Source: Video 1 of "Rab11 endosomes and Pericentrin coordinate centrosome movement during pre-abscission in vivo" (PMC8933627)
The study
The authors film dividing cells in living zebrafish embryos and in cultured human cells to study centrosomes late in cell division, in the period before the two daughter cells, still joined by a cytokinetic bridge, are cut apart (abscission). They also test what the GTPase Rab11, its recycling endosomes and the centrosome protein Pericentrin do in this.

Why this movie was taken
It is part of the basic description of centrosomes in unperturbed cells, related to Fig 1. It shows a dividing cell in a live zebrafish embryo at about the epiboly stage (the related figure gives 5 h post fertilization). Centrin-GFP (gray) marks centrosomes. PLK1-mCherry (cyan) marks dividing cells and can label the centrosome and the midbody of the cytokinetic bridge. Yellow arrowheads point to the centrosomes of the cell of interest; neighbouring cells are also in view. Single panel, 7 frames, 2 min apart; the printed clock runs from 0 to 12 min (the caption says 14 min). Scale bar 10 µm.

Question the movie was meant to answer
Where are the centrosomes of a dividing embryo cell over time, and do they change position within the cell?

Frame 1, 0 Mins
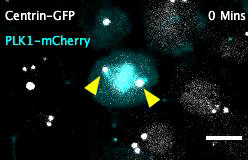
The system is a dividing cell in the early zebrafish embryo, where rapid divisions build the blastoderm as epiboly begins. Each centrosome is a pair of centrioles, marked by Centrin-GFP, within pericentriolar material that nucleates microtubules. In mitosis, two centrosomes organise the spindle poles. PLK1 is a kinase that, in other cells, matures centrosomes and acts at kinetochores, then moves to the central spindle and midbody as the cell divides. After furrowing, the daughters stay joined by a cytokinetic bridge until abscission. The experiment asks whether centrosomes stay at the old pole positions during this exit or move within the daughters, perhaps toward the bridge.

The cell is now in mitosis before chromosome separation, probably at or near metaphase. Its two centrosomes sit about 10 µm apart on opposite sides of a single dense PLK1 mass, which probably marks kinetochores on gathered chromosomes, and smaller PLK1 foci lie beside both centrosomes. The cell is rounded, with no furrow or bridge. Its PLK1 is far higher than in its neighbours, several of which hold diffuse Centrin-GFP in rounded areas, probably interphase nuclei, with closely spaced centrin dots nearby. The spindle-pole positions give the starting reference for any later centrosome movement.

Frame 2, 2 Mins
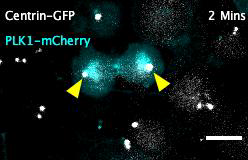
The cell has passed through anaphase and begun cytokinesis within two minutes, which supports the earlier reading of metaphase. The single PLK1 mass has become two, one beside each centrosome, so sister chromatids have probably been pulled to opposite poles with PLK1 still on their kinetochores. The centrosomes have moved from about 10 to about 18 µm apart, so the spindle itself has lengthened, probably by antiparallel microtubules sliding apart in the midzone and dynein at the cortex pulling on astral microtubules. The pole-to-pole axis has also turned.

A furrow now pinches the cell from both sides, leaving a neck several micrometres wide, presumably closed by an actomyosin ring. A small PLK1 focus in that neck fits the kinase's known move to the central spindle, where it helps trigger furrowing in other cells; a mature midbody is unlikely with the neck still this wide. Both centrosomes lie on the far side of their PLK1 masses, away from the future bridge, so no movement toward it has begun.

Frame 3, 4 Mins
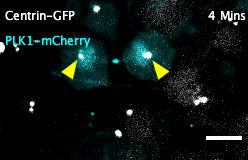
The daughters have finished furrow ingression and are now two rounded cells joined by a cytokinetic bridge. The wide neck is gone, and PLK1 has condensed into a bright focus about 2 µm long in the gap between them, marking the forming midbody. The ring has probably compacted the central-spindle microtubules and their bound PLK1. The bridge itself is barely visible, but nothing here suggests abscission.

PLK1 beside the centrosomes has become dimmer and more diffuse, consistent with its release from kinetochores and, as in other cells, the start of its degradation at mitotic exit. A small PLK1 focus remains next to one centrosome.

Spindle elongation has largely stopped: the centrosomes are about 19 µm apart, and each is still roughly 9 to 10 µm from the midbody. They look more central because each daughter now extends farther beyond its centrosome, probably through rounding and spreading. They have not measurably approached the bridge.

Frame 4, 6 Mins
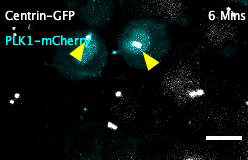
Both centrosomes have left their old pole positions and begun moving within the daughters, the first clear shift toward the bridge. The distance between them falls from about 19 to 14 µm, while the centres of the two daughters come less than 1 µm closer and the midbody stays between them. One centrosome is now about 6.5 µm from the midbody, down from 9, and lies on the bridge side of its cell's centre. The other closes only from about 10 to 8.5 µm, but it travels at least as far within its own daughter, swinging roughly a quarter turn around the PLK1 domain to the cell's edge with its PLK1 focus still attached. Neighbouring cells drift too, but drift alone would not shorten distances to the midbody; tilting of the pair in depth could contribute.

The centrosomes are probably being carried around the re-forming nuclei by motors, or by remodelling of astral and bridge microtubules. The first centrosome's centrin signal is elongated, perhaps because its two centrioles are separating or have turned side-on.

PLK1 around both centrosomes keeps fading and spreading, as expected during mitotic exit. The midbody focus is smaller, probably as the bridge narrows or shifts in focus, but almost as bright at its peak, so abscission is not evident.

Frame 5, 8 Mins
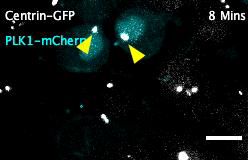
Both centrosomes continue toward the bridge, now clearly at different speeds. The leading one has closed from about 6.5 to 3 µm from the midbody and sits in the part of its daughter nearest the bridge, while the other has closed only from about 8.5 to 7 µm. The pair is now about 9 µm apart, down from 14. Neighbouring centrosomes drift together in one direction, whereas these two converge, so tissue drift cannot explain the approach. The daughters' centres come only about 1.5 µm closer, so most of the convergence happens inside the cells.

PLK1 in each daughter has become a smoother, rounded domain, probably a re-formed nucleus that retains or imports the kinase. The leading centrosome lies on the bridge-facing edge of its domain, which fits motor-driven travel around the nucleus, a route centrioles take in cultured epithelial cells (PMC2893098), though nuclear rotation could also carry it. Its centrin signal is more compact, so the earlier elongation may have been orientation or focus rather than lasting centriole separation.

The other centrosome has lost its distinct PLK1 focus. Midbody PLK1 is dimmer but persists close to the leading daughter, giving no evidence of abscission.

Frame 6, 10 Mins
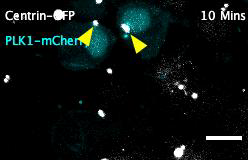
The centrosomes' fast convergence has paused: they stay about 8.5 to 9 µm apart and move roughly together, in the same general direction as several neighbours, so much of this shift is probably tissue drift. The midbody has moved instead, ending up against the leading daughter. Its PLK1 focus is now about 2 to 2.5 µm from that daughter's centrosome (3 µm before) but about 9 µm from the other (7 before), so the asymmetry has grown without the second centrosome clearly retreating. The bridge has probably tilted or been pulled as the daughters shift. Its microtubules are not visible, so a physical link between the leading centrosome and the midbody remains a guess.

The midbody focus is brighter and more compact, perhaps partly through better focus, so the earlier dimming need not mean PLK1 loss. Its position alone does not show abscission.

PLK1 fills smoother, better-bounded domains, supporting nuclear re-formation, with each centrosome at a nuclear edge. The leading centrin signal is elongated again, fitting a centriole pair that has turned or slightly separated.

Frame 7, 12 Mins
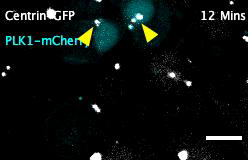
The leading centrosome stays on the bridge side of its nucleus, but its centrin now resolves into two unequal foci about 2 µm apart. The larger has eased back to about 3.5 µm from the midbody, while the smaller sits between them, still about 2 µm away. This supports separation of the two centrioles, perhaps with one held nearer the bridge, although a centrin-containing satellite is possible. Several neighbouring centrosomes also show two dots a few micrometres apart, so such a split need not be tied to the bridge. The midbody focus now also carries centrin signal along with PLK1, more strongly than in any earlier frame. A centriole lying on the midbody, centrin in the midbody itself or spillover between channels could each explain it.

The other centrosome also looks like a close doublet and remains about 9.5 µm from the midbody. Its nucleus has shifted about 2.5 µm toward the sister while the centrosome barely moved, leaving it at the nucleus's side and slightly behind it. The main centrosome signals are now about 12 µm apart, so the approach is asymmetric and, for the larger focus, partly reversible. The midbody persists, and the movie ends without visible abscission.

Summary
Two centrosomes organise the spindle poles, and the daughters they serve stay joined by a bridge after furrowing. At 0 min the cell was probably in metaphase, with centrosomes about 10 µm apart on either side of a PLK1 mass. By 2 min the PLK1 mass had split, the poles were about 18 µm apart and a furrow was pinching. By 4 min the daughters were rounded and PLK1 marked a midbody between them. From 6 min the centrosomes left their pole positions, closing to about 14 µm apart and then about 9 µm at 8 min. Their separation held at 10 min, when the leading one was 2 to 2.5 µm from the midbody. At 12 min the leading centrin signal resolved into two foci; the main signals were then about 12 µm apart. Meanwhile PLK1 resolved into smooth domains, probably re-forming nuclei. Motors pulling along microtubules or nuclear rotation could move the centrosomes, but neither was imaged. PLK1 still marked the midbody at the end, with no visible abscission.

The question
The centrosomes do change position. They occupy opposite poles at 0 min and lie outward of the PLK1 masses at 2 min, then move inward after the bridge forms. One clearly reaches the bridge side of its daughter (6 to 10 min), going from about 9 to 2 to 2.5 µm from the midbody; the last step owes much to the midbody's own shift. Its partner swings about a quarter turn to the side of its nucleus, nears the midbody only slightly (about 10 to 7 µm by 8 min), and then lies about 9 to 9.5 µm away. The movie clearly shows repositioning within the cells, since the centrosomes converge by about 10 µm between 4 and 8 min while the daughters' centres come only about 2.5 µm closer, and shared tissue drift cannot make them converge. It only partly supports movement toward the bridge as a rule: this is one cell, its approach is unequal, the larger leading focus eases back at 12 min while a smaller one stays near the midbody, and depth is unknown.

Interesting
1. The centrosome that moves closer to the bridge has the larger centrin signal from 0 min onward. Centrosome age might bias which daughter's centrosome approaches. Confidence is low, because focus affects apparent size. Test by marking the older centriole with a distal-appendage protein or photoconvertible centrin and scoring many divisions in 3D.

2. The leading centrosome resolves into two unequal foci at 12 min, as centrin appears at the midbody. One centriole may separate toward the bridge, as reported for the mother centriole in cultured cells, where it varies from about half of HeLa divisions to none in a mouse line (PMC2893098). Neighbouring centrosomes are often doublets too, so the split may be unrelated to the bridge. Confidence is moderate for two foci and low for their identity or for centrin at the midbody. Test with faster 3D imaging, a second centriole marker and single-colour controls.

3. PLK1 persists in probable nuclei 10 to 12 min after anaphase onset. Incomplete degradation or rapid import might prepare embryonic cells for a short next cycle, though overexpression could saturate degradation. Confidence is moderate that PLK1 is nuclear. Test with a nuclear-envelope marker, endogenously tagged PLK1 and photobleaching.

